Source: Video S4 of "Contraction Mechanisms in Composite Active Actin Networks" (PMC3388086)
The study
The authors mix purified actin, myosin-II motor filaments and crosslinking proteins in vitro, without cells, and ask how the type of crosslinker affects the behaviour of the network. They compare fascin, which bundles actin filaments in parallel (polar), with cortexillin-I (apolar), and mixtures of the two.

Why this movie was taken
It is the large-scale view of the fascin-only condition: 10 µM actin, 1 µM fascin, 0.1 µM myosin-II, with ATP and an ATP regeneration system. Actin and myosin-II are from rabbit skeletal muscle; fascin is recombinant human. A 1.5 µL droplet sits in dodecane (oil) and is imaged by widefield fluorescence with a 10x objective, captured at 1.19 s per frame. Grey level shows actin filaments labelled with Alexa Fluor 488-phalloidin; myosin and fascin are not labelled. Single panel, with a printed clock (apparently min:s; 09:53 in the last frame) and a 500 µm scale bar. The movie opens with a title card over a false-colour still, which is not part of the time series.

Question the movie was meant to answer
How does the distribution of actin in the droplet change over time, if at all, when fascin is the only crosslinker?

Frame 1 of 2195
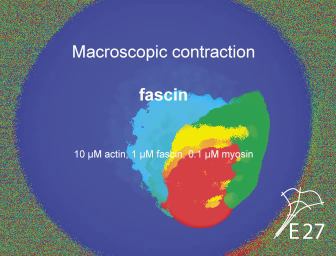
The system is a minimal contractile network built from purified proteins, with no membrane or signalling to steer it. Actin filaments form the scaffold, and fascin, at one per ten actins, binds them into stiff bundles whose filaments point the same way. Muscle myosin-II assembles into bipolar filaments with heads at both ends; burning ATP, these heads walk toward actin barbed ends, so a myosin filament bridging oppositely oriented filaments or bundles slides them past each other. The regeneration system keeps ATP available, so myosin can keep working and also detach between strokes.

Whether sliding becomes large-scale contraction depends on connectivity: too few links and bundles slip past one another, too many and the network resists. Fascin adds a polarity question, since myosin inside a uniformly polar bundle should mostly travel along it, leaving contraction to contacts between bundles. Labelled phalloidin reports where filamentous actin goes, but not myosin or fascin.

This opening card shows no starting state. Its title announces macroscopic contraction, and nested, off-centre regions lie inside the round droplet, perhaps successive network outlines, but their coding is unexplained. The initial actin distribution, and any contraction, must be judged from the time series.

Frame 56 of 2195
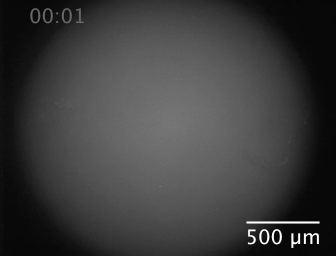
The network begins spread through the whole droplet, with no large-scale contraction yet: one second into the recording, labelled actin gives a smooth, almost featureless signal across its roughly 2 mm width. The gradual dimming toward the rim probably reflects a thinner drop and uneven illumination, since widefield imaging sums the full depth, so it need not mean that actin is concentrated centrally.

At this magnification, single filaments and thin fascin bundles blur together. The even signal therefore cannot show whether filaments are still growing and bundling or already form a connected mesh in which myosin is pulling locally. Either way, local sliding has not yet added up to visible transport of actin over hundreds of micrometres. A few faint wisps near the sides could be early bundles or clumps, or surface material; one time point cannot decide. This is the baseline against which any later clearing or gathering of actin can be judged.

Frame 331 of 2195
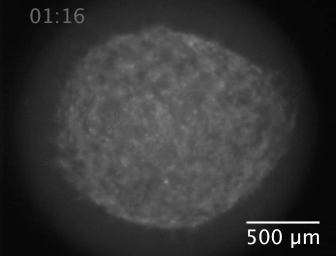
The network has become connected enough for myosin's local pulling to add up to contraction of the whole droplet's actin. The even signal first breaks into faint patches, clear by 00:38, probably as fascin bundles and myosin gathers filaments into clusters separated by actin-poor gaps. Bundling alone could produce this coarsening, but not what follows: by 00:51 the network has its own edge, and by 01:16 it has shrunk to about 1.6 by 1.4 mm, each edge advancing roughly 5 µm per second.

The droplet's dim outline stays put, so the gel is shrinking inside it and leaving actin-poor fluid behind. Patches keep their neighbours, and those near the rim travel farther than those deeper in, as expected if contraction is distributed through a linked mesh. Polar bundling therefore does not prevent contraction; myosin probably pulls between differently oriented bundles. One side lags, its edge frayed into strands, perhaps through uneven connectivity or drag at the droplet surface.

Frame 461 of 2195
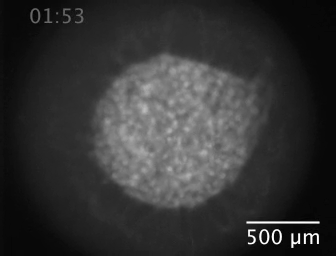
Myosin keeps compacting the whole actin network: between 01:16 and 01:53 it shrinks from about 1.6 by 1.4 mm to 1.1 by 1.05 mm, roughly halving its projected area. Its edges advance at about 6 µm per second early and 4.5 µm per second late, but the mesh still shortens by nearly 1% of its width each second throughout. The edges slow mainly because less gel remains to shorten, so crosslinks and squeezed-out fluid have not yet balanced motor force.

Bright actin clusters stay recognisable beside the same neighbours while drawing closer together, and the network brightens throughout. Existing mesh is therefore being concentrated, rather than a skin sweeping up actin at its edge. Myosin is probably sliding bundles at many internal contacts, so each region's shortening adds to the edge's travel.

A second, much fainter network is already gathering in the cleared fluid. Radial strands surround the gel by about 01:42, and by 01:53 their outer ends join into a lacy rim about 1.5 mm across that moves inward, so filaments and active motors were left behind. The main gel's frayed side trails strands from a corner, next to an unusually straight edge; bundles there may be under tension from residual attachments.

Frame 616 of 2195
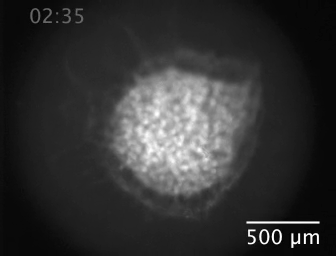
Contraction of the main network is slowing as it compacts. Its diameter falls from about 1.1 to 0.9 mm between 01:53 and 02:35, but its edges advance at only about 2–3 µm per second on average, and below 1 µm per second at the end. Actin clusters brighten and crowd together, so a denser mesh, steric resistance and slower fluid drainage probably now oppose myosin; ATP shortage is unlikely given the regeneration system.

The second, much fainter network closes around the gel as a lacy rim, averaging 4–5 µm per second, faster than the gel itself: about 6 or more at first and about 3 by the end. The rim narrows and brightens as it closes, so the left-behind actin is being concentrated in the same way. Residual or newly assembled filaments, or a layer near the droplet surface, could supply it. Strands joining it to the frayed corner suggest the two networks are linked there.

Outside this rim, faint arcs appear from about 02:25, first beside the end of the straight edge away from the pointed corner. They are probably the start of a third round in fluid the second has only just cleared.

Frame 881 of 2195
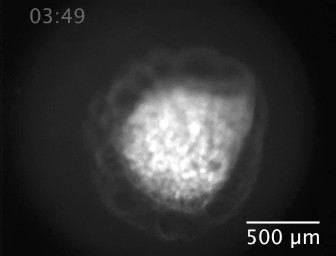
The third, very faint actin network closes into a ring around the first two, so the droplet contracts in successive rounds rather than once. Its first arcs spread into rounded loops on several sides by 02:47, join into a scalloped rim about 1.5 mm across by 03:12, and close to roughly 1.2–1.3 mm by 03:49, at about 3–5 µm per second depending on the side. The fluid left behind by earlier contractions therefore still holds filaments and active motors, probably replenished by continuing assembly or incomplete capture. The rim's inward cusps may mark links pulling on it, with actin-poor fluid filling the lobes between.

The second network has meanwhile collapsed against the main gel, leaving a lacy fringe on one side and a dim band along the straight edge.

The main gel now compacts slowly, its area falling by about a sixth. Recognisable clusters shift together by roughly 80 µm away from the straight edge, suggesting unequal pull or drift added to contraction. They also brighten and merge, though some blurring could be the gel leaving focus.

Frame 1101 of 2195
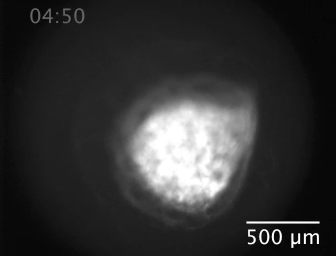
The third actin network is still being pulled in, closing around the main gel as a tighter, smoother shell. It shrinks from about 1.2–1.3 to 1.0–1.05 mm, and its dark lobes narrow as actin-poor fluid is probably squeezed out. Its free sides advance at roughly 3 µm per second, but its edge near the pointed corner of the main gel hardly moves. Strands converge there into a taper, consistent with an attachment to the gel or droplet surface that makes the contraction lopsided.

A fourth, still fainter network is gathering outside it. Arcs detach from the outer part of the droplet from about 04:00 and move inward by roughly 200 µm by 04:50, at about 4 µm per second on the clearest sides. Each round so far has followed the last by roughly a minute, which may be the time the residual actin needs to become connected again.

The main gel's mean diameter falls only from about 0.81 to 0.77 mm, its edges moving well below 1 µm per second. A persistent actin-poor hole and neighbouring clusters keep their arrangement, so the mesh is compacting without much rearrangement, probably against increasing crowding and crosslink resistance. It brightens until its centre looks saturated, so further densification there cannot be judged.

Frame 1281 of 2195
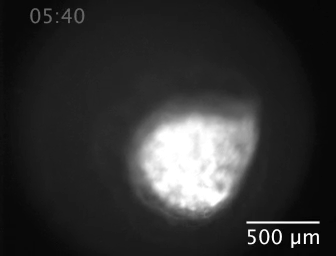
The third network is collapsing onto the main gel, so actin left behind by earlier rounds is being added to the same aggregate. Its shell draws in by about 120–140 µm on the free sides, around 2.5 µm per second. Along the straight edge the actin-poor gap closes by roughly 05:20; on the opposite edge, beside the pointed corner, a dim, blurred band remains.

The main gel shrinks only slightly, from about 0.77 to 0.74 mm in mean diameter. Its actin-poor hole and neighbouring clusters shift about 70 µm together while the droplet outline stays put, so much of the edge motion is now translation. Unequal pull from attached strands or internal flow could cause this. The corner shifts with the gel, which weakens my suggestion that it was firmly anchored to the droplet surface.

The fourth network keeps contracting: its faint arcs move inward by another 130–140 µm, near 2.7 µm per second. They barely rise above the surrounding fluid, so each round gathers less actin than the one before.

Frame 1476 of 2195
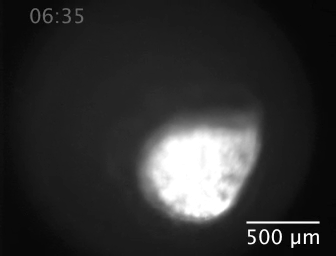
The third network's collapse is nearly complete: its shell, with the lacy loops lying beside the hole, is now pressed almost flush against the main gel, adding late-captured actin to one aggregate. Where the loops were, the shell barely moves and the gel advances into it, whereas on the opposite side both move the same way. Relative to the gel, the shell still draws in by roughly 40–70 µm in 55 s, about 1 µm per second and slower than before, probably as it meets dense mesh. A dim band persists beside the pointed corner.

The main gel shortens by only about 5%, but its hole and neighbouring clusters travel about 60 µm together, toward the nearby droplet rim. Myosin forces balanced within the gel cannot move it as a whole, so this needs uneven attachment, fluid flow or settling in a curved drop. The preserved cluster arrangement suggests a nearly solid mesh.

Outer arcs continue inward, barely detectable, so little filamentous actin seems left to gather.

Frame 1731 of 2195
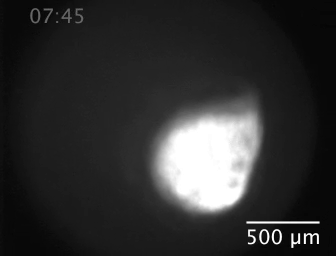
The aggregate now moves more than it contracts, and its motion changes abruptly. Until about 06:41 it keeps drifting toward the droplet rim near 1.2 µm per second. It almost stalls for some ten seconds, and from about 06:52 sets off in a new direction, roughly parallel to the rim, at about 2 µm per second while turning by 0.2–0.25° per second. Over the 70 s the hole and the actin-poor patch next to it travel about 110 µm together and the gel turns by about 10° with almost no change in size, so it behaves as one stiff body.

Such a sudden turn weakens my suggestion of settling in a curved drop and fits a change in loading, such as a strand giving way or a new one pulling off-centre; fluid flow remains possible. In egg-extract droplets, losing a link to the boundary likewise reverses the force on a contracted aggregate (PMC7173961), but no link is seen breaking here.

Myosin's remaining contraction is slight: the shell narrows against the gel by perhaps 20–30 µm, while the dim band at the corner persists. The hole fades and the edge texture softens, which could mean filling-in or focus loss. The fourth network lingers as a faint arc meeting the pointed corner and a weak shoulder on the opposite side, now moving mostly with the gel.

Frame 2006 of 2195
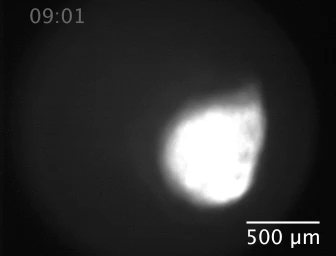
The compacted network is coming close to rest. Between 07:45 and 09:01 the hole and the neighbouring actin-poor patch travel about 60–75 µm, still roughly parallel to the droplet rim. That is a little under 1 µm per second, down from about 1.5, and most of it is over by about 08:36. The gel also turns by a further 4° or so in the same sense, nearly all of it before that time. Translation and turning fade together, as expected if one cause drives both; whatever displaced the gel, whether off-centre strands or fluid flow, is probably weakening or meeting more resistance.

Myosin may still be shortening the gel slightly: its width, shell included, falls by about 4%, though a little of this comes from the turning. The hole shrinks and fades in place, consistent with slow compaction closing it, although glare from the saturated centre or focus loss could look similar. The dim band beside the pointed corner persists.

No new network gathers from the surrounding fluid, whose faint residual signal stays even. Either too few filaments remain there to form a connected mesh, or any assembly is too slow or sparse to detect.

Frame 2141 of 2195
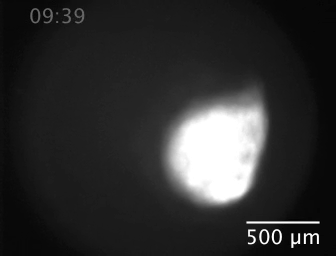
The actin network has reached a near-stationary compacted state. Over 38 s the hole and its neighbouring patch shift only about 10 µm, roughly 0.3 µm per second, and width falls by perhaps 2%, close to what the blurred edge can resolve. Myosin's pull is probably nearly balanced by crowded, crosslinked bundles, though loss of motor activity with crosslinks holding the shape would look the same. The gel does not spring back or shed visible actin.

The saturated core recedes on the side away from the hole, exposing mottled clusters, while the surrounding fluid dims by about 4%. Gel and fluid dim together without any change of outline, after more than two minutes in which the fluid signal was level, so a dip in illumination or exposure is likelier than actin leaving or steady bleaching. The dip also makes the gel look slightly narrower and the hole clearer, so neither says much about compaction.

With fascin alone, actin has gone from filling a 2 mm droplet to one off-centre aggregate about 0.7 mm wide: polar bundling permits macroscopic contraction.

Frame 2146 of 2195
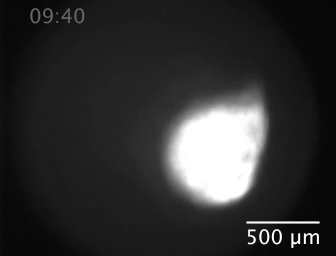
The compacted actin network does not measurably move or contract over this one-second step: its pointed corner, straight edge, hole and neighbouring actin-poor patch keep their positions. At the last measured rate of about 0.3 µm per second, any motion would be too small to resolve here.

The brightening is not new actin arriving. The saturated core spreads back over the mottled clusters on the side away from the hole, the hole looks shallower, and the surrounding fluid brightens by about 2% too. Filaments could not be transported or assembled on both sides of the gel boundary this fast without the gel moving, so lamp output or exposure has recovered from the preceding dip. A return this quick also rules out bleaching as the cause of that dip. The near-stationary state rests on the stable geometry, not on brightness.

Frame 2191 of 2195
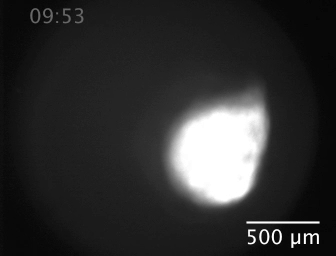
The actin network ends the movie as a compact, near-stationary gel. Over the last 13 s its hole, straight edge and pointed corner keep their arrangement and shift together by at most 5–10 µm, close to what the blurred edges can resolve. Any remaining motion therefore looks more like slight drift of a stiff body than further contraction. Myosin may be stalled against crowded, crosslinked bundles or may have lost activity; unlabelled motors leave this open.

The dim band at the corner persists, and the surrounding fluid neither gathers a new network nor receives visible actin from the gel, so the redistribution is stable on this timescale.

For the movie's question, fascin alone supports contraction to roughly an eighth of the droplet's starting projected area, through a main collapse followed by weaker rounds that add leftover actin. Core saturation hides the final density and the fraction captured, and how cortexillin compares needs its own recordings.

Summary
Fascin gathers actin filaments into polar bundles, and myosin-II filaments, powered by ATP, slide bundles past each other. Once enough contacts link the mesh, these local pulls add up across the droplet. At 00:01 labelled actin fills the roughly 2 mm droplet almost evenly. Patches are clear by 00:38, and by 00:51 the network has its own edge inside an unchanged droplet outline. It shrinks to about 1.1 mm by 01:53, every part shortening at nearly 1% per second, and to 0.9 mm by 02:35, with clusters brightening and keeping their neighbours, so an existing mesh is being concentrated. Contraction then slows, probably against crowding, crosslinks and fluid drainage. Leftover actin forms fainter networks from about 01:45, 02:25 and 04:00, which close in on the main gel, each weaker than the last. From about 05:00 the gel increasingly drifts; at about 06:52 it abruptly changes direction and begins to turn as a stiff body. By 09:53 it is a near-stationary, off-centre aggregate about 0.7 mm wide.

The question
With fascin alone, actin changes from an even distribution to one compact aggregate covering roughly an eighth of its starting projected area, surrounded by actin-poor fluid. The movie answers this clearly for this droplet: frame 56 gives the baseline, frames 331 and 461 the main collapse, frames 461–1476 the weaker rounds, and frames 2006–2191 the end state. Polar bundling is therefore compatible with macroscopic contraction. In the paper's companion droplets, actomyosin without crosslinker stays spread for ten minutes (Video S2), and cortexillin alone also gathers its actin, into a visibly smaller aggregate (Video S1), so crosslinking matters but either polarity allows contraction. The answer is partial on amount and mechanism: saturation hides the final density and captured fraction, widefield imaging loses depth, and myosin and fascin are unlabelled. Myosin dependence needs its own recording.

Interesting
Repeated contraction: new networks gather in fluid already cleared by earlier ones, roughly once a minute, four rounds in all. In egg-extract droplets, new networks likewise form near the boundary and contract as repeated waves that fuse with a central cluster (PMC7295813). Here filaments may keep assembling, or each collapse may miss some. The four rounds are clear, the source of their actin is not. Prepolymerised actin, or blocking further assembly after the first collapse, would separate these; labelled myosin would show whether motors also remain.

Whole-gel motion: the compacted gel first drifts toward the rim, almost stalls, then from about 06:52 moves parallel to the rim and turns by about 14° in all, with almost no change in size during the fastest turning. The sudden change suggests that its loading changed, perhaps a strand breaking or engaging, but no break is seen and flow is not excluded. Tracer beads would reveal flow, and cutting strands at the pointed corner would test pulling.

Arrested end state: the gel stops and does not spring back. Motors may be stalled under tension, or inactive with crosslinks holding the shape. The near-stationary state is clear, its cause unknown. Laser cuts would reveal stored tension; inhibiting myosin with blebbistatin, or adding ATP, would test whether motors still matter.

